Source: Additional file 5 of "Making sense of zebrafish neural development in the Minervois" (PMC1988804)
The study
The report summarises talks on zebrafish sensory systems, brain wiring and behaviour, with emphasis on live imaging. One topic is the posterior lateral line, whose sensory neurons have a peripheral axon and a central axon that goes to the hindbrain.

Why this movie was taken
It illustrates a peripheral lateral line axon in an embryo injected with a HuC-Kaede plasmid, which labels neurons with the fluorescent protein Kaede (here not photoconverted). The embryo is given as 28 "hph" (probably hours post-fertilisation). It is the same axon as in Additional file 4, here displayed in three dimensions: a single panel with a grey rendering inside a white gridded box on black. Grey is display colour only. The clock at lower left runs from 17:59:11 to 18:58:11, about 59 min; it is probably time of day, not embryo age. A pointer on the "Time" colour bar at lower right marks progress. Grid spacing, frame interval and body orientation are not stated.

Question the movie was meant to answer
What do the shape, branches and position of a lateral line axon do over time in the living embryo?

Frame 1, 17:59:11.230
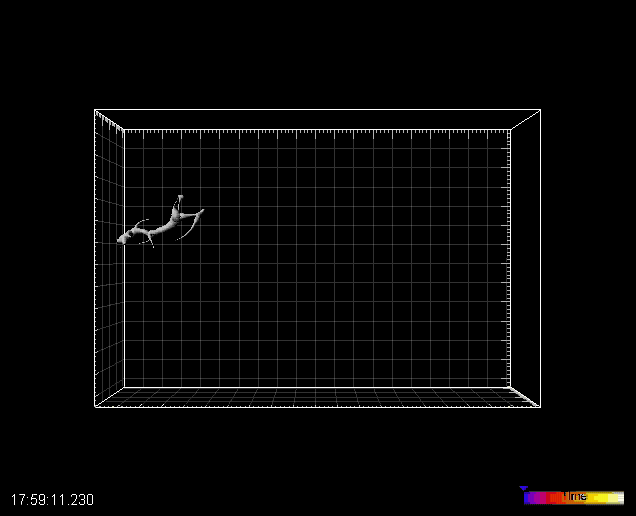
A posterior lateral line sensory neuron is extending its peripheral axon through the embryo, and at the start its far end is already split into several exploring processes. The HuC promoter drives Kaede in neurons, and mosaic plasmid expression probably explains why one axon stands alone. The cell body lies out of view, presumably in the ganglion behind the ear, with its central axon running to the hindbrain.

In other work, peripheral growth cones travel tailward with the migrating lateral line primordium, which supplies GDNF as a guidance cue, and later innervate the hair cells it deposits. The primordium is unlabelled here, so the movie can test how the axon advances and remodels, but not directly what it follows.

The thick shaft enters at the edge of the volume and forks distally. One short arm ends in a small swelling, while the other tapers and gives off a long, fine process curving back toward the shaft. This spread suggests a branched growth cone, with actin-rich filopodia probably sampling the surroundings. Hair-like side processes also leave the shaft further back, so protrusion is not confined to the tip. Gaps in the finest ones may only reflect the rendering threshold. One frame cannot show which processes are growing or retracting.

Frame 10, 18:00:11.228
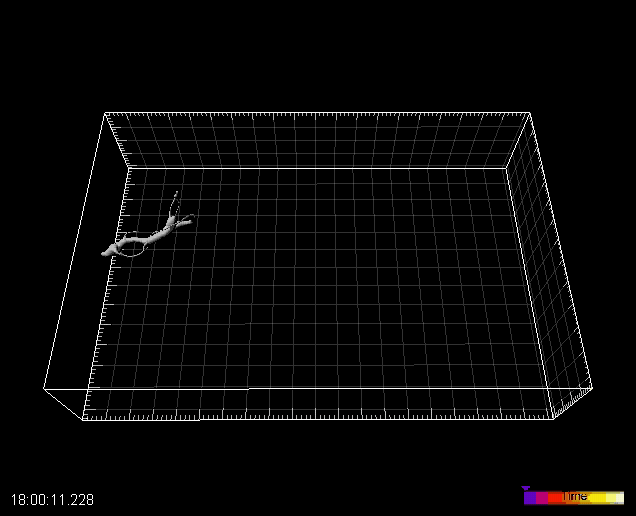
Over this first minute the axon holds its main course while its finest side processes rearrange. The shaft and its distal fork keep their arrangement, and neither arm clearly advances. Near where the axon enters the volume, the short spur and broken threads beside the shaft give way to a longer, bowed process that appears to loop back to it. At the fork, the short arm's outer part becomes thin and discontinuous, and its end swelling is less distinct.

This contrast probably reflects a microtubule-supported shaft bearing actin-based filopodia that can extend, bend or withdraw within a minute, although signal near the rendering threshold could exaggerate the changes.

The volume is also being tilted, so the distal curved process's apparent collapse against the arm is not evidence of retraction: it changes in projection even while the clock stands still. That process evidently reaches through depth, so its earlier "curving back" was partly a matter of viewpoint.

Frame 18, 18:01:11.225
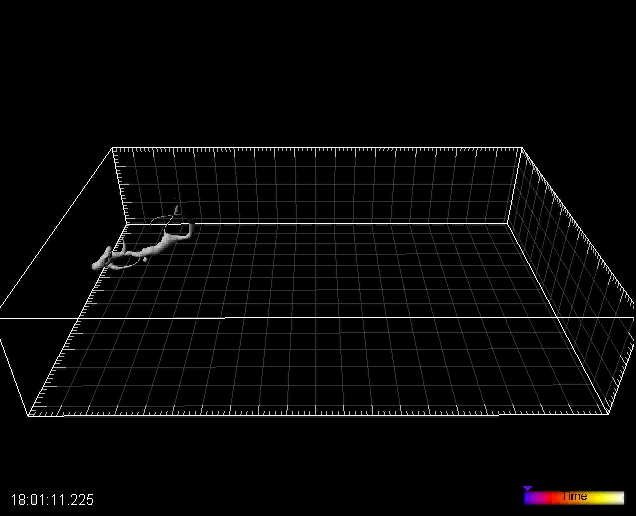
The axon is redistributing its volume among side processes while its tip makes no clear advance. Where a thin thread ran beside the proximal shaft, a stout spur now stands, with another short projection closer to the entry point. The bowed process seen a minute ago persists and has thickened near its proximal end, which makes it more likely to be a real protrusion than rendering noise. A small knob has also appeared along the shaft.

Kaede fills the cytoplasm, so thickening suggests that cytoplasm, perhaps followed by microtubules, is entering some filopodia. The same happens at the fork: with the new minute, the robust arm gains a solid, upturned end where its fine curving process began, so that process is probably filling from its base. The short arm has continued to thin and is now mostly a broken thread beyond a narrow base. This could be early competition between branches, although a threshold effect remains possible and neither arm has clearly won.

Only the later uprighting of the hook and the swing of the fine process come with the clock unchanged, so those reflect the tilting view.

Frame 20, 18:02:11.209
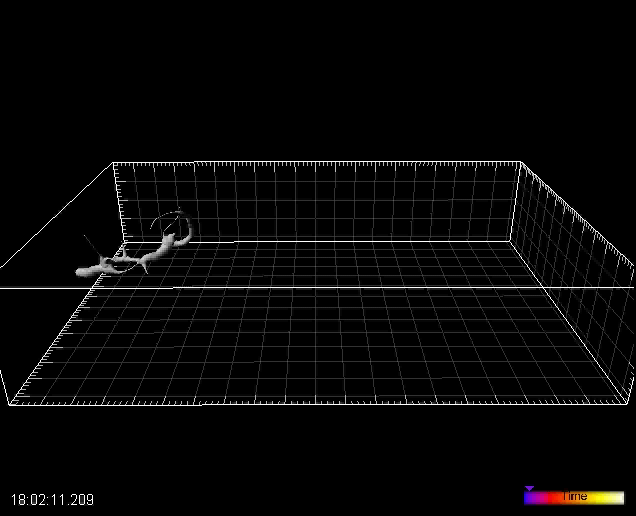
The axon is sending out new exploratory processes along its shaft and filling one at its forked end. With the new minute, a long, very fine process appears near the entry point, rising from a narrow base where a blunt projection stood. Farther along, the small knob seen a minute ago has given way to a tapered spike joined to the shaft, so it was probably an early protrusion rather than noise. Appearance within one time step fits rapid filopodial extension by actin polymerisation, though a process already present but too dim to render could look the same.

Not all side processes change this quickly: the stout spur and the bowed process both persist, the latter still broad at its proximal base and thread-like where it meets the shaft. This suggests that some protrusions are stabilised while others turn over.

At the fork, the short arm remains a stub with a broken thread, while the robust arm's solid part lengthens along its curved process. Tilt adds to its height, but in the fixed-view recording of the same axon (Additional file 4) the signal there rises by more than half in this minute. Cytoplasm is therefore probably still flowing in, although the tip barely gains reach.

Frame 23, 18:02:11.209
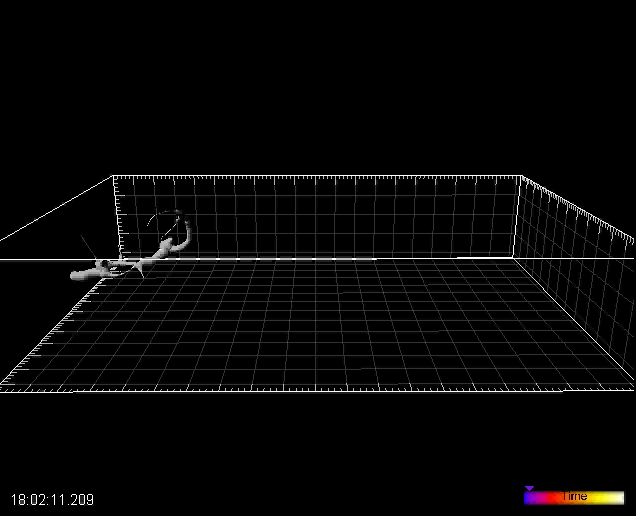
The axon does no detectable new growing or retracting here, because the clock stands still and the same biological moment is simply seen from a lower angle. What the turn adds is information about how the neuron occupies the tissue. The shaft flattens slightly as the floor of the volume foreshortens, while the robust distal arm keeps its tall arc, so this arm probably climbs through depth rather than continuing in the shaft's plane. The long, fine process near the entry point also stays prominent, whereas the stout spur almost disappears against the shaft, suggesting that side processes project in different directions, as would suit sampling the surroundings in three dimensions.

The short arm's broken thread still points toward the other arm's bent end, but a projection cannot show whether they touch. The spur's near-disappearance should not be counted as withdrawal unless it stays missing once time advances.

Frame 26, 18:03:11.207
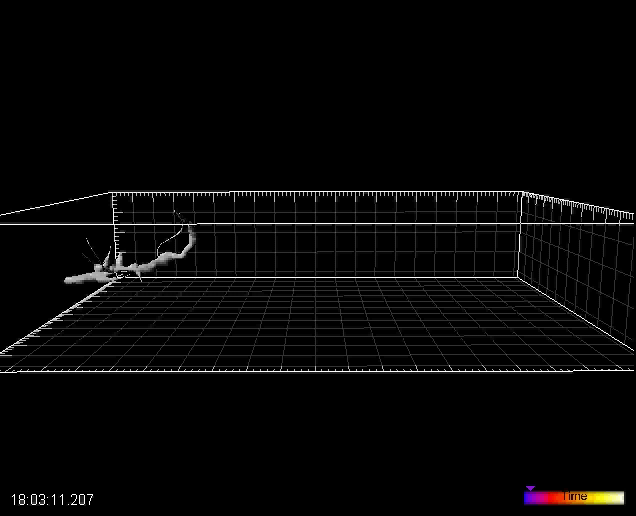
The axon now appears to commit more cytoplasm to one distal arm, which strengthens the earlier suggestion of branch competition. The short arm's stub held its shape while only the view turned, but with the new minute it sinks into a low swelling on the shaft, leaving a slender thread that reaches toward the robust arm's end. That arm looks fuller along its outer bend, although its tip does not clearly advance. Its fine backward-curving process is reduced to a short, broken thread pointing outward. Retraction or reorientation by actin remodelling is likely, but lost signal at the rendering threshold could contribute.

Near the entry point, the neuron becomes more exploratory: upright, tapered projections stand where the side processes were low, and the long fine process persists in broken form. One projection may be the stout spur, so the spur's withdrawal remains unsupported. The spike farther along endures. Gain and loss of protrusions are thus occurring together on one axon.

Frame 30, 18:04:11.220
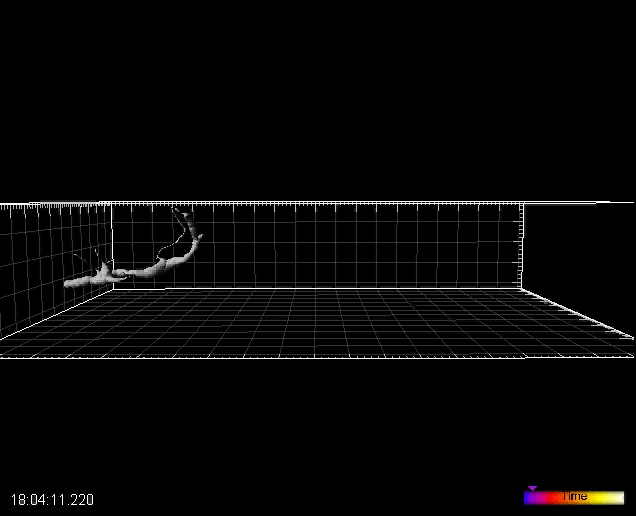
The axon is now consolidating its leading arm. Where the robust arm ended in faint, broken threads, a thicker, hooked end now reaches further, and a short new spike juts from its outer bend. The view is still tilting, so part of the added height is perspective, but the previously broken end becomes solid only with the new minute. Cytoplasm has therefore probably entered an exploratory process, perhaps with microtubules following, which is how a growth cone turns a filopodium into new axon.

The short arm's thread persists, more continuous and running close to the leading tip, so the arm is reduced but not eliminated, and the case for competition is only partial.

Near the entry point, the separate upright projections give way to one stout, tapered protrusion with two detached fine threads. The spike farther along, which I called enduring, is no longer evident; retraction is likely, though the shaft may hide it. Protrusions along the shaft thus keep turning over while the tip builds.

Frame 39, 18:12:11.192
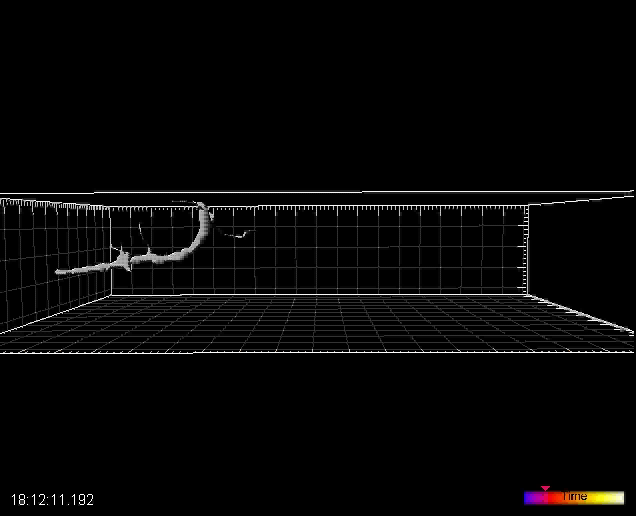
Over these eight minutes the axon consolidates its leading arm, lets the short arm shrink and opens a new line of exploration from the outer bend. The spike there lengthens and splits by 18:08. A very fine process then reaches outward, roughly continuing the shaft's course, while the spike shrinks to a remnant by 18:12. The fine process now has a thicker, forked outer part, perhaps a small growth-cone-like swelling; its faint link to the bend is probably below the rendering threshold.

The short arm loses its long thread, briefly bears shorter projections, and is now a small nub, while the leading arm becomes thick and smooth. This strengthens the case for branch competition, with cytoplasm and probably microtubules favouring one arm. That arm's tip meets the volume's edge, however, so further growth there could be missed.

Near the entry point, several fine processes spread out, then mostly give way to a compact, spiky swelling, consistent with continuing actin-based turnover.

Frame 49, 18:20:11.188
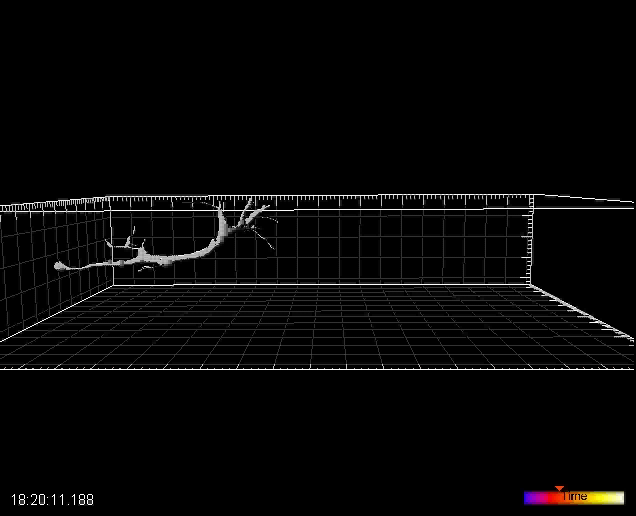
The axon is building a new growth-cone-like ending from the outer bend, which changes the balance among its branches. The fine process there first gains a thick outer part, then a visible link to the bend, and finally several stout branches bearing thin filopodia. Because it keeps growing over several minutes, it is more than threshold flicker. Cytoplasm is probably flowing into a process first laid down by actin, with microtubules perhaps following.

Meanwhile the leading arm tapers toward its tip, so my earlier reading of it as the winning branch was premature; resources may be shifting to the new ending, though the tilting view may add to the taper. The short arm's nub no longer stands out.

Near the entry point, the spiky swelling gives rise to a persistent side branch that runs back along the shaft and forks. A rounded bulge also appears in the shaft where it enters the volume, perhaps cytoplasm or transported cargo, though clipping at the edge could shape it.

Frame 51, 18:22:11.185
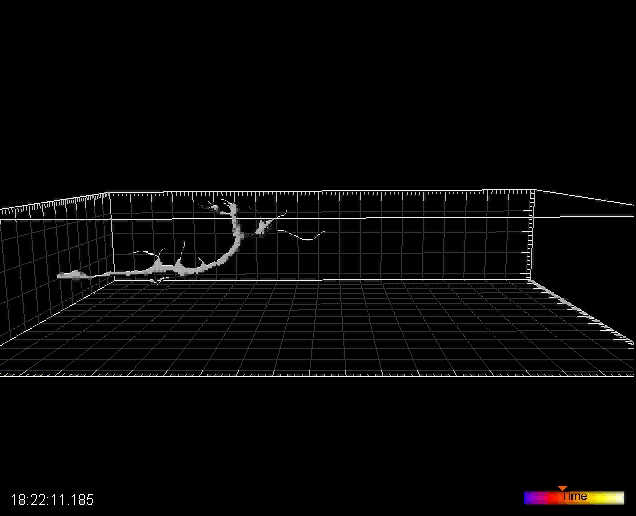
The axon now sends a very long exploratory process outward from its new ending while the stout branches there shrink. By 18:22 they are reduced to a small thickened remnant with a fine extension, and a wavy thread reaches well beyond their former limit. A link too thin to render probably joins them. Rapid filopodial extension fits this, but the loss of bulk argues against steady conversion of this ending into axon.

The leading arm meanwhile curls back, briefly shows a swollen end, then carries a tuft of short processes. It is still exploring, so my suggestion that resources were leaving it is weakened.

Along the shaft, the forked side branch gives way to a thinner process, and additional tapered spikes stand farther along.

The shaft's swellings and bend also shift distally together, which could mean that the axon is being towed forward, or that the embryo is drifting. The bulge moves with them and shaft now shows behind it, so it is probably a real varicosity rather than an edge-clipping effect; its matching shift gives no evidence of transport along the axon.

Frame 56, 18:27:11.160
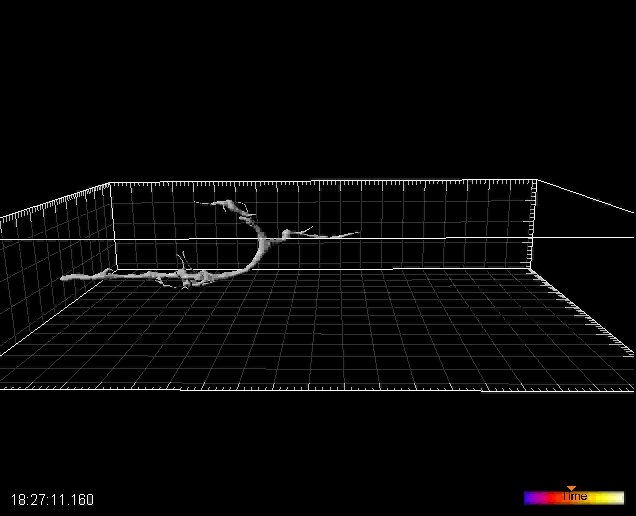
The axon is now turning its long exploratory process into a branch. By 18:24 the outer thread joins the bend through a solid, tapering stalk; it then puts out a short-lived side filopodium, and by 18:27 it is a straighter branch with a knobbed base and a fork. Cytoplasm has probably entered a path laid down by actin, so my doubt about its conversion to axon was premature. The brief break in its link at 18:26 may be only threshold loss.

The leading arm meanwhile thins into beads, then regains continuity, with fine processes still at its end. This again suggests support shifting to the outward branch, without loss of the arm.

The bend and the shaft's side processes keep shifting distally together, yet the leading arm's tip hardly follows. Either the shaft is carried past a held tip, or the tip grows backward as the tissue drifts. In the fixed-view recording of this axon (Additional file 4), a dim object ahead of the tip advances about as far as the bend, so drift, or a shared carrier such as the primordium, stays open. Beside the shaft, fine threads gather into a denser tangle as the upright spikes thin out.

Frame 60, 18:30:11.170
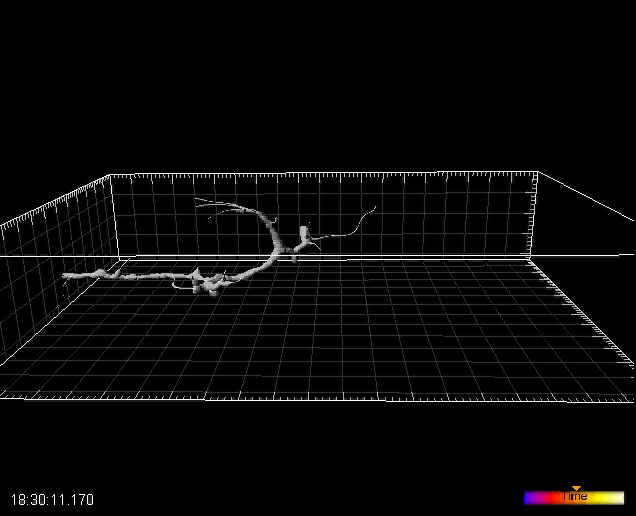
The axon now concentrates its outward growth at the branch's base, while the far end goes back to probing. The basal knob lifts into a short loop at 18:28, swells into a broad blade by 18:29 and is a blunt column by 18:30. The small tilt cannot explain this growth, so it is probably a lamellipodium-like, actin-driven protrusion that cytoplasm has filled. Beyond it, the branch thins to a thread that bends one way, straightens and then bends the other, with little net gain in reach. My claim that this stretch was becoming a branch was therefore premature; only its base is consolidating.

The leading arm loses its swollen end and becomes a smooth taper with a fan of fine filopodia, still sampling rather than withdrawing.

Along the shaft, the tangled threads and upright spikes give way to a lumpy cluster with a looped process. Cluster and bend again shift distally while the leading arm's filopodial tips stay put. The shaft could be towed past them, but filopodia extending backward during a general drift would look the same.

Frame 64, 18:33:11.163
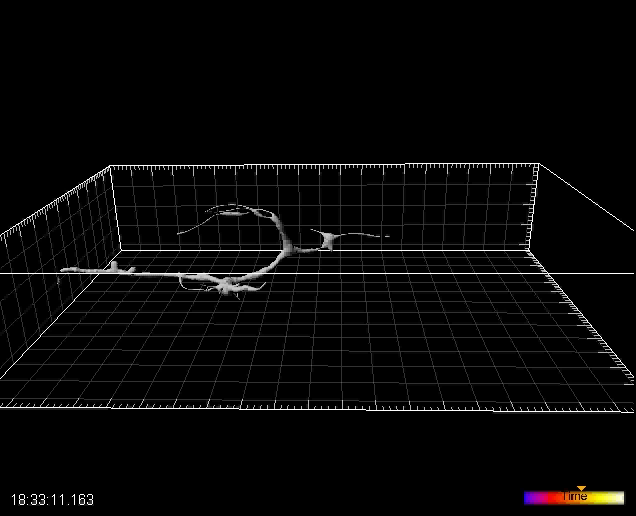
The axon now withdraws the blunt column on its outward branch, so its base was not consolidating as I suggested; the column was another transient protrusion. It narrows and tilts by 18:32, then shrinks into a small triangular node bearing a fine filopodium. The far thread shortens sharply by 18:31 and re-extends by 18:33, as expected of actin-based probing, though dim tips could drop out of the rendering. The node nevertheless moves outward more than the bend does, and the stalk between them lengthens and thins. The ending is therefore probably advancing and stretching its link, which could supply part of a towing force.

The leading arm's outer part separates into fine strands, one carrying a spindle-shaped swelling, perhaps a packet of cytoplasm. One filopodium reaches farther back, so this arm keeps exploring as its tip thins.

Along the shaft, the upright spike subsides and the cluster extends a tapered process distally. The cluster and the bumps near the entry point again shift distally, which fits towing but does not exclude drift.

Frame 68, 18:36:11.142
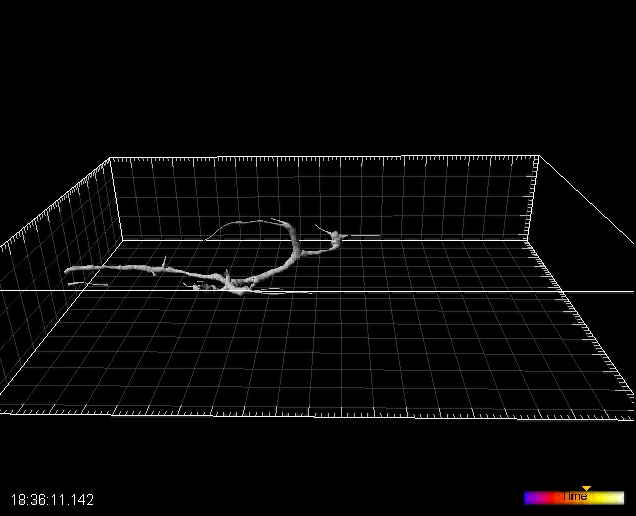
The axon shifts its exploration to the shaft cluster while both distal endings lose bulk. The cluster's tapered process extends distally each minute, thinning into fine, partly broken threads by 18:36; actin-driven filopodia are probably advancing faster than cytoplasm can fill them. The leading arm's strands and spindle-shaped swelling give way to one main thread whose reach fluctuates, so this arm is probably losing support, though dim strands could be missed.

The outward node shrinks to a compact knob and its far thread ends with less reach. The bend now shifts at least as far as the node and the stalk no longer lengthens, so my idea that this ending helps tow the shaft is weakened.

Near the entry point, the low bumps give way to a slender spike by 18:35. If it arose from the more distal bump, that site moved farther than the bend or cluster, which uniform drift alone would not explain. The thin stretch of shaft beyond it also thickens, so cytoplasm or cargo may be moving distally. A fine, broken thread also comes into the volume beside the shaft, so a further process is arriving whose origin lies out of view.

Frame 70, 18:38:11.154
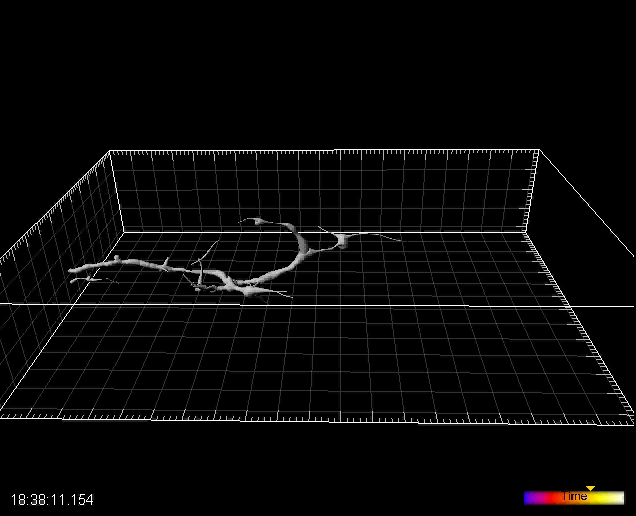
The axon's leading arm is still probing, and cytoplasm is gathering behind its thin tip. Its thread first reaches farther back over the shaft, then its middle disappears while the stretch nearest the arm thickens into a small swelling with a short filopodium. Full retraction is possible, but an oblique thread remains close to where the outer part lay, so the link may simply be too thin to render. An upright process from the tangle beside the shaft now rises toward that thread. They may meet, but a projection cannot prove contact.

The shaft cluster loses its upright spike and the farthest distal threads, while the base of its distal process broadens and bears two short filopodia. Cytoplasm is probably filling an actin-built path, though its persistence is untested. The outward ending remains a compact node, and its far thread extends again.

The cluster, bend and node shift distally together, so they do not separate towing from drift. The spike near the entry point moves less, which suggests local stretch if it is the same spike.

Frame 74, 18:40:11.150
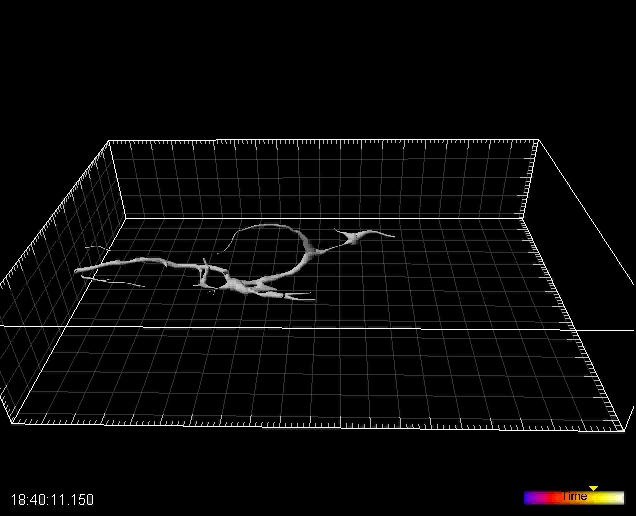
The axon spreads the leading arm's small swelling out again and puts its clearest growth into the shaft cluster. By 18:39 the swelling is gone and the arm tapers into one continuous thread, curving back to where the separate oblique thread lay. That thread was therefore probably its outer part, and the cytoplasm I described as gathering behind the tip was only a transient packet. The thread persists at 18:40, so the arm is thin but not retracted.

The cluster's distal process lengthens well beyond the shared distal shift and ends in two prongs, with a short blunt lobe behind them. Because its base stays thick, cytoplasm is probably still following actin-driven extension. The tangle simplifies into an upright strut that seems to bridge shaft and cluster, though a projection cannot prove a closed loop.

The outward node broadens into a triangle while its far thread loses a little reach and thickens nearby. Near the entry point, the spike subsides as a fine thread lengthens beside the shaft.

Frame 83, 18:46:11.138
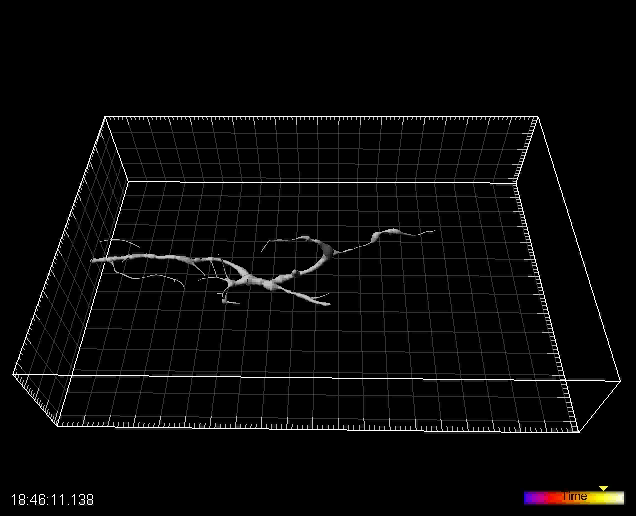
The axon is turning the shaft cluster's distal process into a smoother side branch. Its two prongs and the blunt lobe behind them give way to a thicker, lumpy process by 18:42; after a transient swelling near its end, it becomes a continuous taper with a fine side filopodium. Its tip gains little reach, so cytoplasm is probably consolidating existing length, perhaps with microtubules entering. Its persistence over six minutes supports that reading.

The leading arm's thread first reaches toward the shaft, then fluctuates and ends shorter, with its tip drawn toward the bend. This suggests partial retraction, although a dim end could be missed, and it means the tip no longer looks held in place.

The outward node narrows, rounds up and then spreads into its far thread, which gains reach. Cytoplasm is probably redistributing along that path.

Fine struts beside the shaft keep rearranging, and an elbowed process leaves the cluster; the tilt exposes some of these spaces.

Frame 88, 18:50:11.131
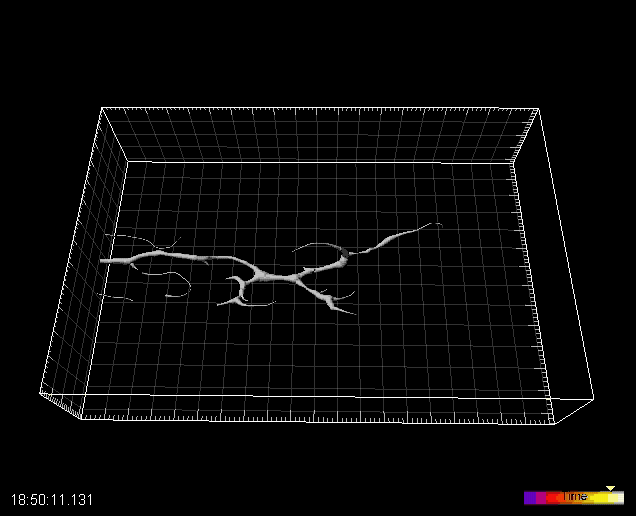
The axon is moving bulk out of the leading arm while its other endings fill. The leading arm's thick outer curve thins to a thread by 18:47 and then shortens toward the bend, making further retraction likely, though a dim tip could be missed. The outward node meanwhile spreads into its far thread, and by 18:50 its stalk is thicker, so the shaft runs more smoothly into this branch. Its tip gains little reach, so cytoplasm is probably filling existing length.

The cluster's side branch thickens toward its end and spreads into several prongs, like a small growth cone; a brief gap at its base at 18:48 is probably threshold loss.

The struts beside the shaft drop out one by one, leaving the elbowed process as a stouter hooked branch with a long distal filopodium. Any bridge to the shaft was therefore temporary. The shaft between the two side branches lengthens by about a third and smooths, consistent with local stretching. Near the entry point, a fine thread curls back as it extends. A second thread, entering from outside the volume on the shaft's other side, forks by 18:48; it may belong to this neuron or to another labelled one.

